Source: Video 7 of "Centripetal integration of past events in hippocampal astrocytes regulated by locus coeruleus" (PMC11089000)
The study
The authors use two-photon calcium imaging through an implanted window in head-fixed, awake adult mice to relate astrocyte activity in hippocampal CA1 to behaviour, neuronal activity and arousal, and they manipulate the locus coeruleus (LC), a noradrenergic brainstem nucleus.

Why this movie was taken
It belongs to the experiments combining imaging with LC stimulation. DBH-iCre mice express the red-shifted opsin ChrimsonR in LC neurons, stimulated by 635 nm light through an optical fibre. Astrocytes in CA1 stratum oriens express virally induced GCaMP6s (grey, brighter when calcium rises). Single plane, about 650 × 650 µm, recorded at 30.88 Hz, shown speeded up and denoised with DeepInterpolation. A title card comes first. The clock is in seconds; the last frame reads 311.3 s. Yellow trace: mean fluorescence of the whole field; dot: current time; breaks: gaps of 5–20 s between recording segments. The mouse is behaving, so spontaneous movement is possible. Unsure: exact pulse protocol, how stimulation times are marked, and the meaning of the small "1" in the centre.

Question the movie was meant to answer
Does astrocyte calcium change with LC stimulation, and if so where and when?

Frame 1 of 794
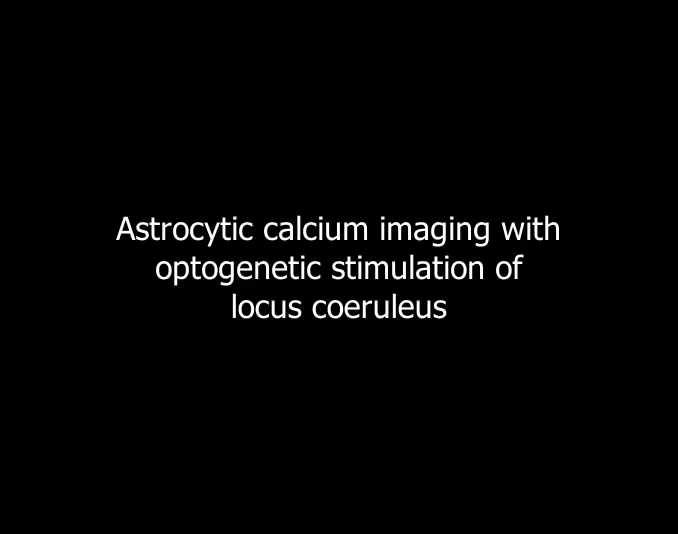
The system is a long-range neuromodulatory circuit: noradrenergic neurons of the locus coeruleus send thin, widely branching axons from the brainstem to hippocampal CA1, where they run among astrocytes of stratum oriens. Each astrocyte fills its own territory with fine processes that contact synapses and capillaries, and gap junctions couple it to its neighbours. Work in other brain regions shows that noradrenaline, released largely by diffusion from varicosities, acts on astrocytic α1-adrenergic receptors; Gq signalling then produces IP3, which releases calcium from the endoplasmic reticulum. Because this cascade is slow, such responses typically lag by seconds and can involve many cells at once, as they do during arousal or locomotion.

Here, red light drives ChrimsonR-expressing LC neurons while GCaMP6s reports calcium in the astrocytes. The experiment asks whether LC firing is enough to raise that calcium, and whether the rise is field-wide or confined to some cells or processes. A spontaneous movement could recruit the LC by itself, so timing and repeatability across stimulations will matter. LC axons can also release dopamine in the hippocampus, so a response alone would not identify the transmitter.

Only the title card is showing, so the astrocytes' resting state cannot yet be judged.

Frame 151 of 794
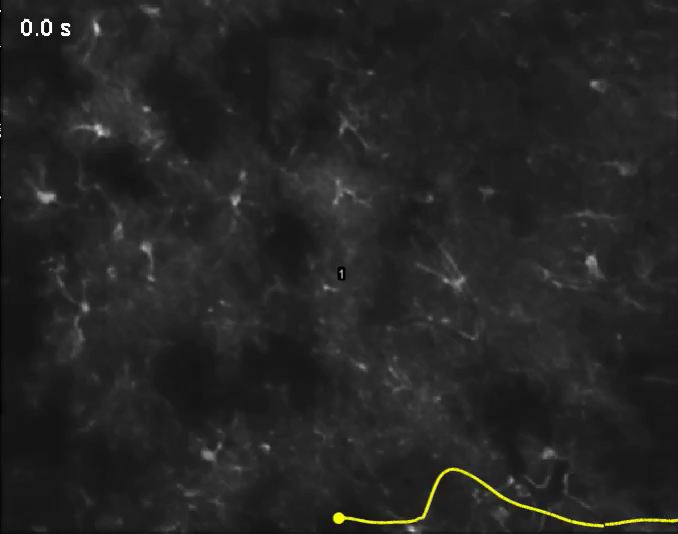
The astrocytes start from what looks like a quiet baseline. At 0.0 s, GCaMP6s shows scattered somata with a few thick branches, set in a faint haze that is probably the unresolved mesh of fine processes where most astrocyte membrane lies. At rest, ER pumps and plasma-membrane pumps keep cytosolic calcium low, so GCaMP6s is dim. The brighter cells may simply hold more indicator or lie better in the focal plane; one time point cannot show that they are active. The dark patches, tens of micrometres wide, are probably vessels or their shadows, or territories with little indicator.

The field average drawn ahead of the dot stays flat, then climbs steeply and decays more slowly before the first break. That asymmetry would fit near-synchronous store release followed by slower calcium clearance and GCaMP6s decay. Whether LC stimulation triggers it, and which cells take part, is not yet visible.

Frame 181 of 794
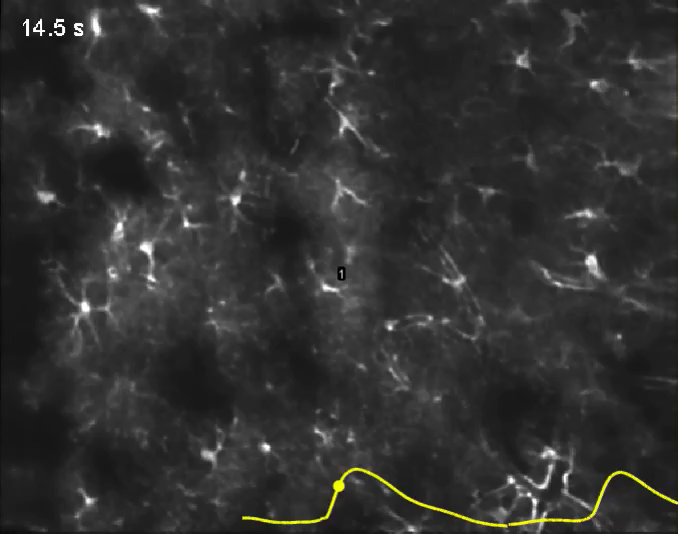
The astrocyte network passes from rest into a widespread calcium surge just after a square marker, probably the LC light pulse, flashes at 11.6 s. Until then the field is settling: branches of one far-left cell, slightly bright at 0.0 s, dim over about 10 s. GCaMP6s is only starting to turn up at 12.6 s; by 14.5 s almost the whole field is brighter, including cells barely visible before. Calcium rises in somata and thick branches, and in paired lines that are probably endfeet sheathing small vessels, so the dark channels between them are likely capillary lumens.

Such near-simultaneous onset across hundreds of micrometres, one to three seconds after the marker, favours a shared signal, such as diffusely released noradrenaline driving IP3-dependent store release, over a wave passing slowly from cell to cell. Recruitment is uneven in size: cells already bright at rest gain perhaps a third while some dim ones more than double, through differences in receptors, stores or indicator level. Most landmarks stay in place, so a focus shift cannot explain it. One pairing cannot separate LC drive from a startle to the light or a chance arousal.

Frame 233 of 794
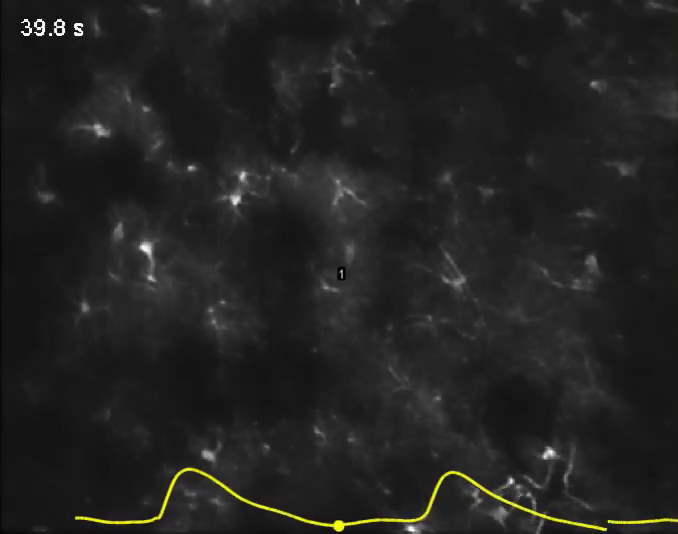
The astrocytes are clearing their calcium, and recovery is much slower than onset: the field average peaks near 17 s, then needs about 20 s to fall back, ending slightly below its starting level. Recovery differs by compartment. The haze of fine processes fades markedly by 27.2 s, while several somata and thick branches stay bright. One large star-shaped cell brightens further after 14.5 s, is still bright at 27.2 s and is nearly dark by 35.9 s. Thin processes, with more membrane per volume, probably extrude calcium faster, while somata may keep releasing from the ER. SERCA and plasma-membrane pumps presumably do the clearing, though slow GCaMP6s unbinding stretches the tail. The small undershoot could reflect depleted stores or bleaching.

The upcoming trace is informative: in the next segment the average rises again after nearly the same delay, about 12 s, with similar height. That regularity favours timed LC stimulation over spontaneous arousal, although a startle to each stimulus remains possible.

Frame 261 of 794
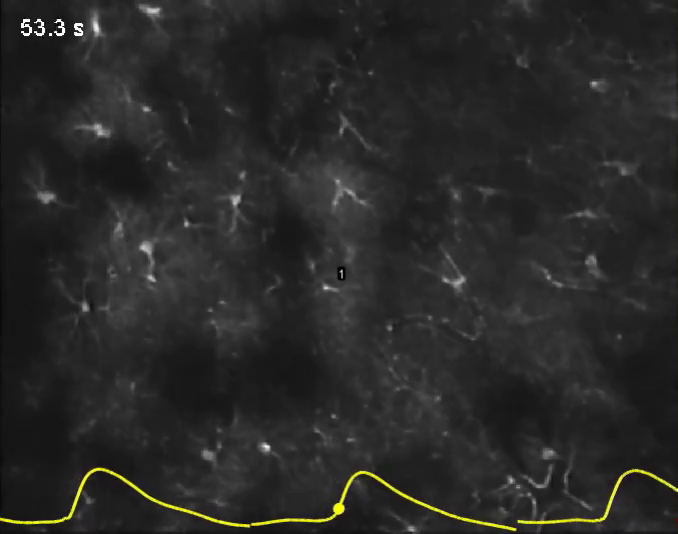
The astrocytes enter a second calcium surge, and its timing again points to LC stimulation. From 41.7 to 49.5 s they stay mostly quiet, with the field average creeping up only slightly, although one soma near the lower edge brightens steadily by itself before any pulse, probably a spontaneous event. The square marker, probably the LC light pulse, returns at 51.4 s while the average is still at the foot of its rise; by 53.3 s GCaMP6s is clearly brightening. This repeat of the short lag after the first marker fits ChrimsonR-driven noradrenaline release followed by Gq–IP3 store release, though a startle-driven route remains possible.

The early recruitment is uneven but far-flung. One cell shows branches radiating from its soma, the fine-process haze brightens in some territories before others, and paired, probably perivascular, processes reappear. Distant cells starting together again argue for a shared input over cell-to-cell spread.

Several somata and perivascular processes bright at 39.8 s are much dimmer by 41.7 s, across the recording gap, so the first response had a late tail in individual cells that the field average hid.

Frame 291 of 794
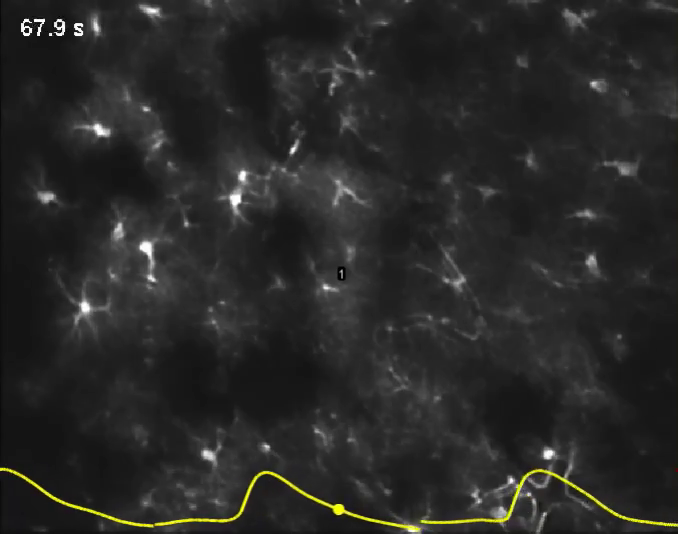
The astrocytes complete a second surge and begin clearing it. GCaMP6s spreads through somata, branches and haze by 55.3 s, the field average peaks between 55.3 and 58.2 s, and it is about half recovered by 63.0 s, with roughly a fifth of the rise left at 67.9 s.

One star-shaped cell shows the order within a single astrocyte. At 55.3 s its branches and outer processes are already bright while the soma is still rising; the soma is brightest at about 58–61 s, as the surrounding haze fades, and outlasts the outer processes. That fits calcium entering or being released early in fine processes, where most receptors probably lie, with slower somatic ER release and clearance, though slow indicator kinetics blur the timing.

Other cells keep their own tempo: a short process between neighbouring astrocytes brightens only by 58.2 s and stays bright at 67.9 s. A shared trigger therefore sets the onset, while local stores and pumps probably set the duration. The third peak, already drawn, is equally high, arguing against lasting store depletion.

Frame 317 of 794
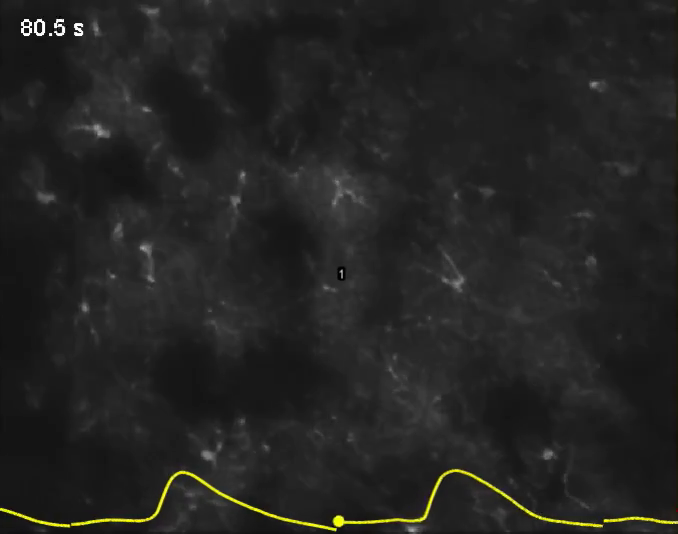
The astrocytes finish clearing the second surge, and cells sharing one trigger recover on very different schedules. The star-shaped astrocyte loses most of its remaining GCaMP6s signal between 69.8 and 72.7 s, its branches shrinking back to a dim soma by 78.6 s. By contrast, a neighbouring soma with one thick branch and a pair of somata near the field's centre still hold about half of their rise or somewhat less at 78.6 s; they return to rest only across the recording gap, at 80.5 s. The coiled, probably perivascular, processes also fade. Local differences in pumping, store refilling or lingering IP3 probably set these tempos.

The field average ends below its pre-stimulus level, then restarts near that level after the gap, as faint haze returns while somata are dimmer. This makes bleaching, which I suggested earlier for the undershoot, unlikely. Calcium in fine processes may transiently fall below rest after the surge, although absorption by dilated vessels or a small focus shift could mimic this. The clock seems to skip the gap, so true recovery is longer than the clock suggests.

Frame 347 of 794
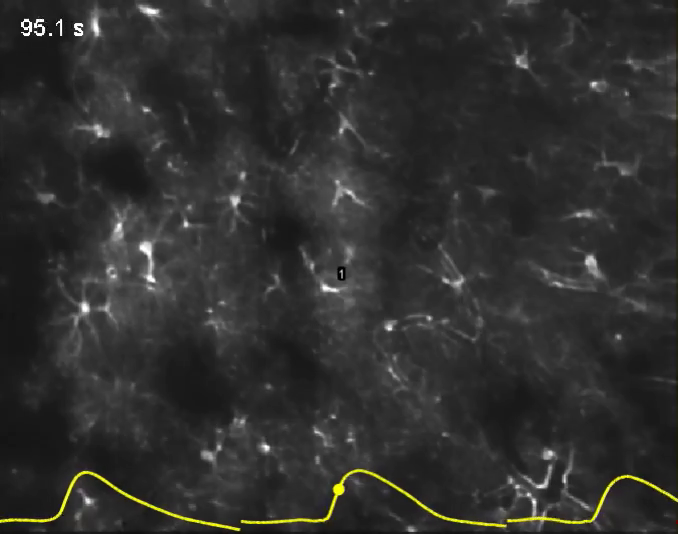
The astrocyte network, refilled and reset, enters a third surge that recruits many of the same structures. GCaMP6s stays near baseline from 80.5 to 92.1 s, except in a few processes; the thick branch of one left-sided soma brightens steadily by about half while the soma barely changes, a local event that spreads to no neighbour. The square marker flashes at 93.1 s at the foot of the rise, and by 95.1 s the field average has made nearly two-thirds of it. This third pairing in three surges strengthens the reading of LC drive.

The star-shaped astrocyte lights up again, as do the soma with one thick branch and the coiled perivascular process. Branching paired lines, probably endfeet along a forked vessel, also brighten strongly. This repeatability suggests stable differences between cells in receptors, store content, indicator level or nearby LC varicosities.

Haze now fills the margins of a broad dark region, leaving a smaller dark core. Much of that region therefore probably holds low-calcium astrocyte processes; only the core may be vessel or unlabelled tissue.

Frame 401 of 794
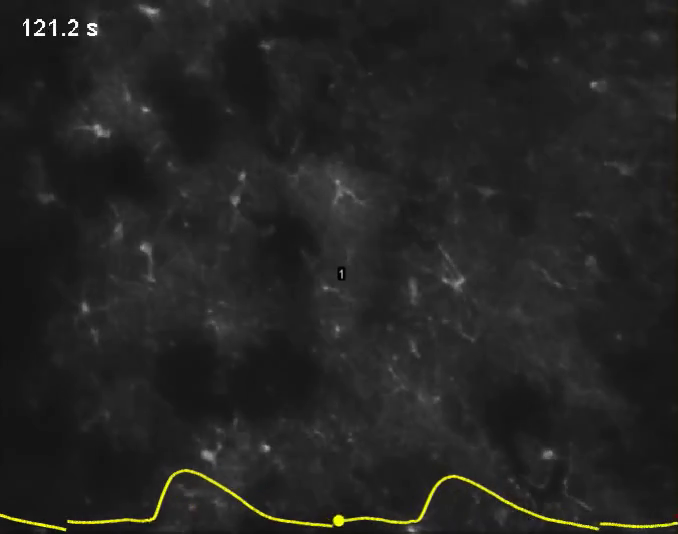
The astrocytes complete a third surge and clear it in nearly the same cell-by-cell order as before, so relative response duration looks like a stable property of each cell. The field average peaks shortly before 99.9 s and is near baseline by 112.5 s. The star-shaped astrocyte again loses its outer branches first: its soma is still strong at 107.7 s and close to rest by 112.5 s. The central pair of somata, modest at 95.1 s, joins late, and with the soma that has one thick branch outlasts most neighbours, keeping about half of its rise at 117.4 s and reaching rest only across the gap. Fixed differences in IP3 handling, store content or pump density could explain this.

The undershoot also recurs: dark areas widen by 112.5–117.4 s and partly refill with haze at 121.2 s. Low calcium in fine processes or light absorption by dilated vessels both remain possible. Across the same gap a few short processes right of the field's centre appear abruptly while bright spots along the coiled process vanish, so a slight change of focal plane is likelier than new calcium events.

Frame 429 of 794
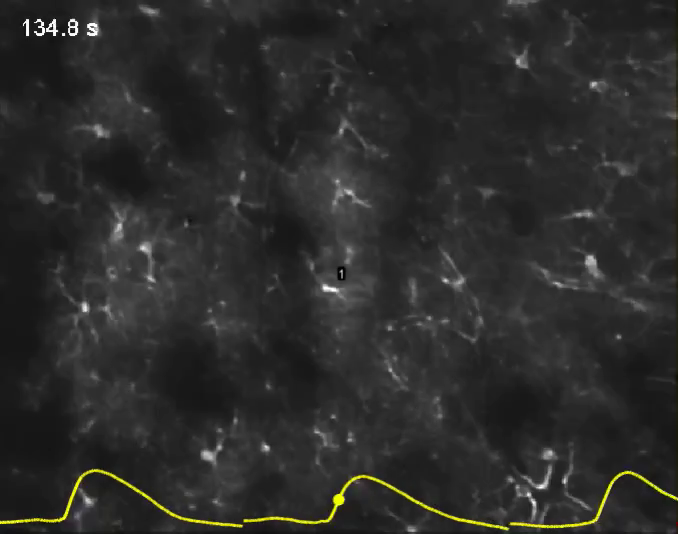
The astrocytes first show local activity that stays local, then a fourth surge that spans the field. From 121.2 to 130.9 s the average makes only a small hump and settles, while a few thin processes below and beside the field's centre brighten without recruiting their neighbours. Such events are probably spontaneous. At 132.9 s the square marker returns, again at the foot of the rise, and by 134.8 s the average is about halfway up. This fourth pairing in four surges makes chance arousal an unlikely cause, though a startle to each pulse would keep the same timing.

Somata, radiating branches and endfeet along the forked vessel brighten together, as expected if diffusely released noradrenaline triggers store release in many cells. About three-quarters of the field has already risen clearly, so territories differ mainly in how soon and how strongly they respond; cells bright at rest gain least in proportion. The late central pair of somata has hardly started.

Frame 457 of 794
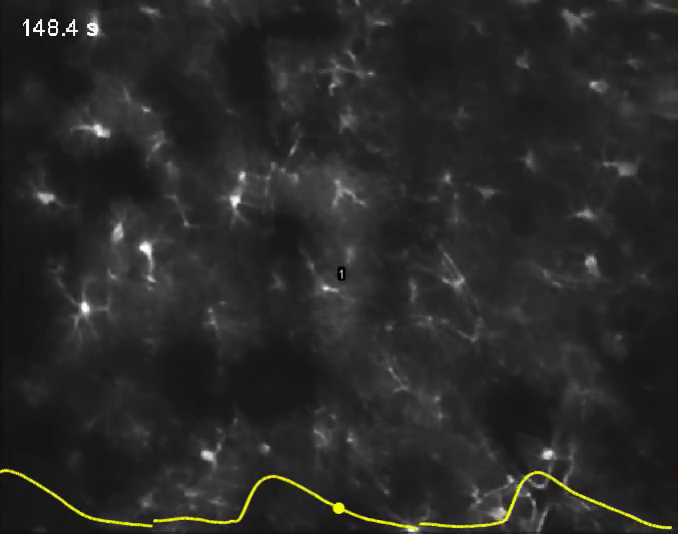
The astrocytes complete the fourth surge and begin clearing it, with the same order inside cells as before. The field average peaks near 138 s and has just over a quarter of its rise left at 148.4 s. In the star-shaped astrocyte, branches are already lit at 134.8 s while the soma is modest. The soma then brightens sharply by 136.8 s and stays strong to 144.5 s as the surrounding haze fades. This again fits early signalling in fine processes followed by slower somatic ER release and clearance.

The central pair of somata is again late and persistent. Paired, probably perivascular, lines beside that pair strengthen after 134.8 s and fade by 148.4 s.

Dark territories widen while many somata still glow, so the undershoot probably starts locally, hidden in the average. Endfeet around the forked vessel also change outline, so vessel dilation or slight tissue movement could contribute.

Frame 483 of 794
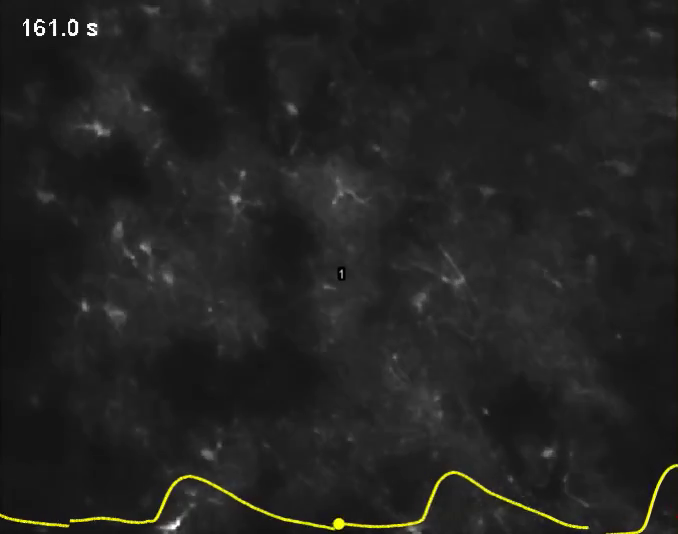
The astrocytes finish clearing the fourth surge and return close to rest. The star-shaped astrocyte again loses its branches early, fading to a dim soma by 159.1 s. The soma with one thick branch still holds about a quarter of its rise at 159.1 s and drops to rest across the recording gap; the central pair and the endfeet along the forked vessel are nearly at rest by then. This fourth repeat of the order strengthens the case for cell-specific calcium handling.

At 161.0 s several structures that were dark or faint have brightened: a soma above the central pair, a cell body beside the star-shaped astrocyte, a patch near the V-shaped process and a process at the field's lower edge. The change is a single step at the gap, other fine processes change in the same step, and the whole image is displaced by about a micrometre. A slightly different focal plane, now cutting through other cells, is therefore likelier than several spontaneous calcium events at once, although these cannot be excluded for any single cell.

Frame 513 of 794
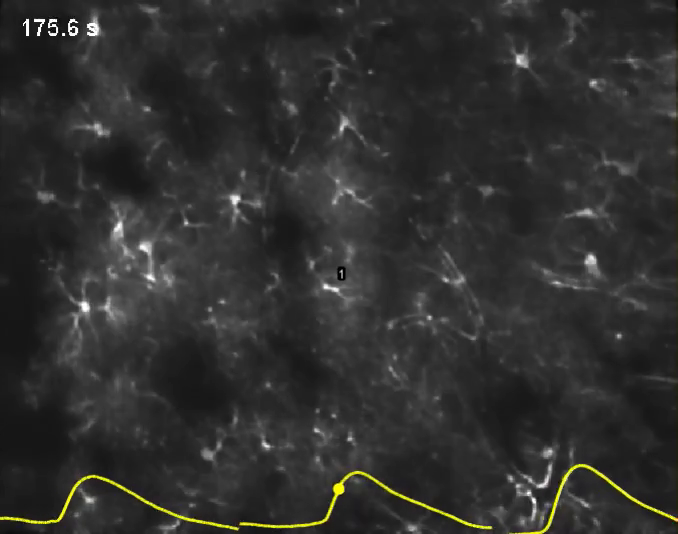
The astrocytes hold near rest for about 12 s, then enter a fifth surge, once more just after the square marker, which flashes at 172.6 s. At 173.6 s the field average is only just turning up; by 175.6 s branches, somata and haze are bright across the field and the average has made about two-thirds of its rise. The star-shaped astrocyte at the far left again shows radiating branches, and its surrounding haze and branches move first, its soma following within about a second. The fifth pairing of marker and surge keeps the delay of the others.

The endfeet along the forked vessel brighten with the rest of the field. Their altered outline at 173.6 s includes dark fringes beside bright ones, probably from the denoising at fast onsets, so it does not show that endfeet lead.

At 167.8 s several cells briefly blur and dim while the haze hardly changes, then return, probably brain movement as the mouse shifts; no surge follows at once, weak evidence that movement alone is insufficient. The cells that appeared at 161.0 s stay visible through the segment, as expected from a changed focal plane.

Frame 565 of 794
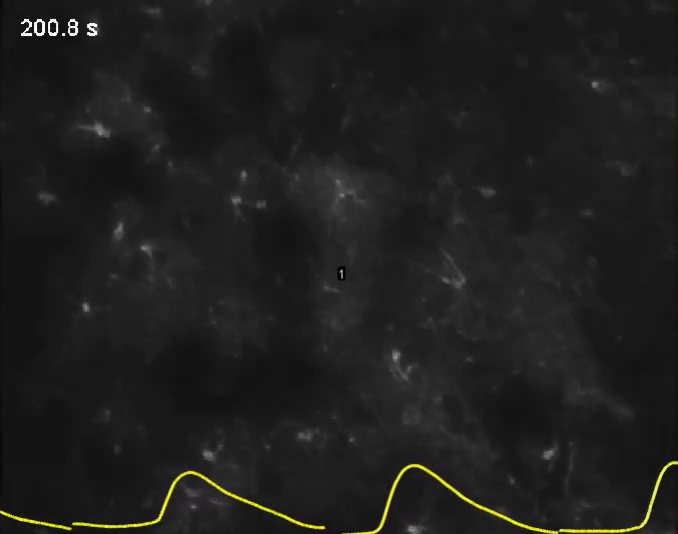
The astrocytes complete the fifth surge and clear it in broadly their usual order, but the tissue moves during the decline. The field average peaks near 178 s, then falls until 197.9 s. The far-left astrocyte loses most of its branch signal by 193.0 s, while its soma still glows. Paired, probably perivascular, lines left of the field's centre strengthen by 179.4 s, late as in earlier surges; slow IP3 build-up or spread from neighbours could delay them.

Between about 182 and 186 s many scattered cells dim sharply together and partly recover, a thin process appears right of the broad dark region and a soma above that region brightens. A shift of focus as the mouse moves explains this better than simultaneous calcium changes, so that soma's late rise is not secure evidence of a late response.

Haze around the dark region is already fading by 183.3 s, well ahead of the somata, so fine processes there clear early. Across the break most cells dim by 200.8 s while one curved process appears, so focus has probably changed again. Unlike after earlier gaps, the trace restarts lower, which this change of plane could explain without any fall in resting calcium.

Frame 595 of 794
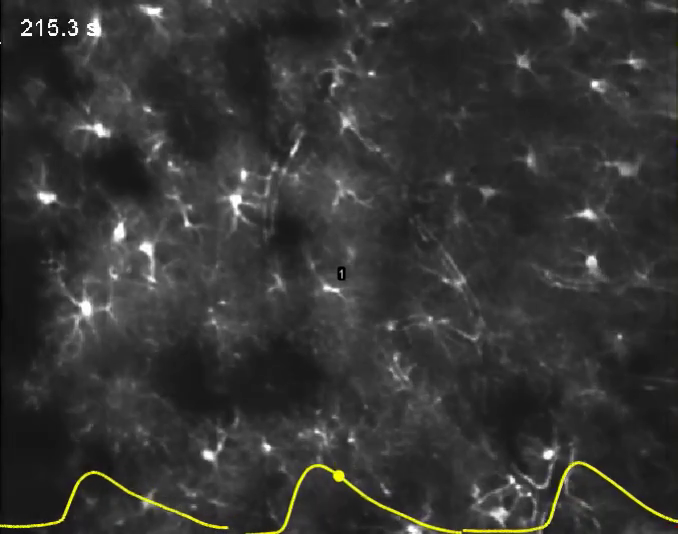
The astrocytes leave an unusually dim rest and enter a sixth surge, and again the square marker comes first, at 206.6 s. The pulse falls only about 8 s after the segment starts, against about 11–12 s before, and the surge comes earlier by the same amount. That shift is informative: the response follows the marker rather than a fixed time after recording resumes, which argues against a rhythm of the mouse or of the recording and for LC stimulation.

The pattern inside cells is familiar. At 208.5 s haze, branches and the perivascular network at lower right are bright, while the far-left astrocyte's soma is still modest; that soma is intense by 210.5 s. Paired, probably perivascular, lines left of centre strengthen only by 212.4 s, again late. The average peaks near 212 s, about 6 s after the marker, and by 215.3 s haze is fading around still-bright somata. The rise above baseline is the largest so far, about a third greater than earlier ones. Stores and receptors are evidently fully responsive, although the lower starting level, possibly a change of focal plane, inflates the comparison.

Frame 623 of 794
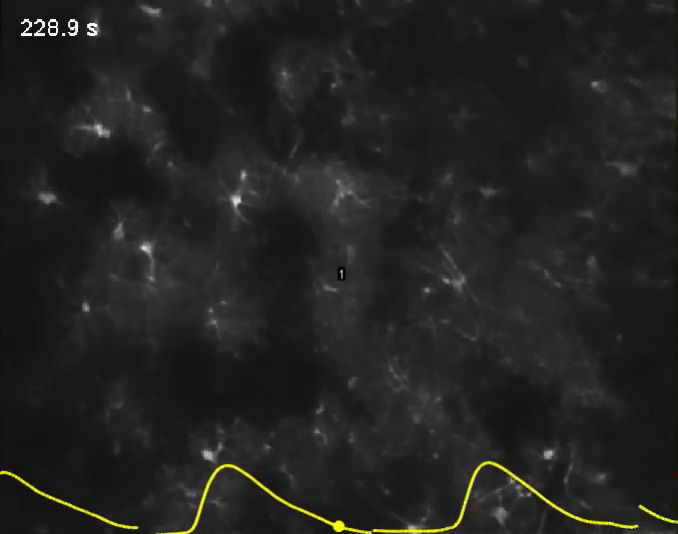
The astrocytes clear the sixth surge at the usual pace and in the usual order, so the earlier pulse and larger rise leave the recovery machinery unchanged. The field average is half recovered near 220 s, about 8 s after its peak as in most earlier surges, and almost at baseline by 228.9 s. The far-left astrocyte dims from its outer branches inward, leaving a faint soma, whereas the soma with one thick branch and the pair beside the perivascular lines outlast it, still holding close to half of their rise at 228.9 s. That again suggests cell-specific release and clearance.

As surrounding haze sinks, a patch around the branched cell above the field's centre stays lit, probably one astrocyte's fine-process territory, or a few, clearing late. The dark zone beside it widens, compatible with low calcium in neighbouring processes or a dilated vessel. This time the field average does not fall below its pre-pulse level, so an undershoot is not an obligatory part of recovery.

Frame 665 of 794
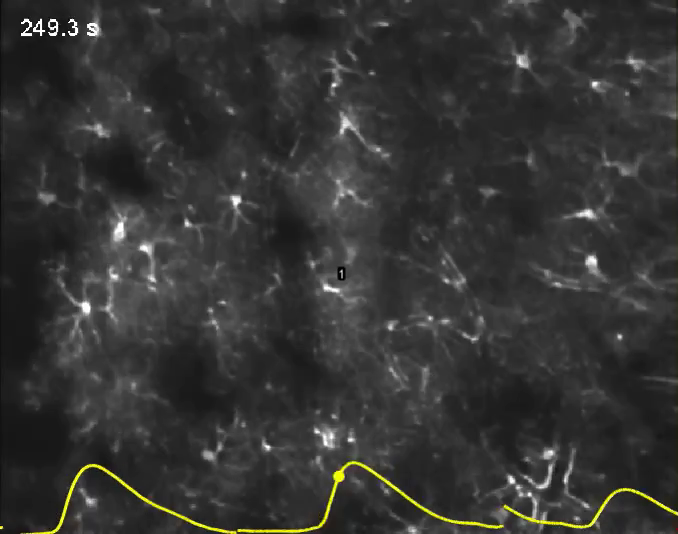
The astrocytes rest for about 11 s, then enter a seventh surge that again follows the presumed LC pulse. GCaMP6s stays low from 235.7 to 242.5 s; the square marker is on from 245.4 s for about a second at the foot of the rise, and by 249.3 s the average has made about four-fifths of it. This seventh pairing in seven surges supports noradrenaline-driven store release, with startle still possible. Somata in the nearly dark upper right light up with their branches, as do the far-left astrocyte and the perivascular network, so a silent territory at rest is not an unresponsive one.

One cell at the edge of that upper-right territory behaves independently: its soma brightens by 242.5 s, before the marker, and no longer stands out while its neighbours surge. It was probably in a spontaneous event and may have been left partly refractory.

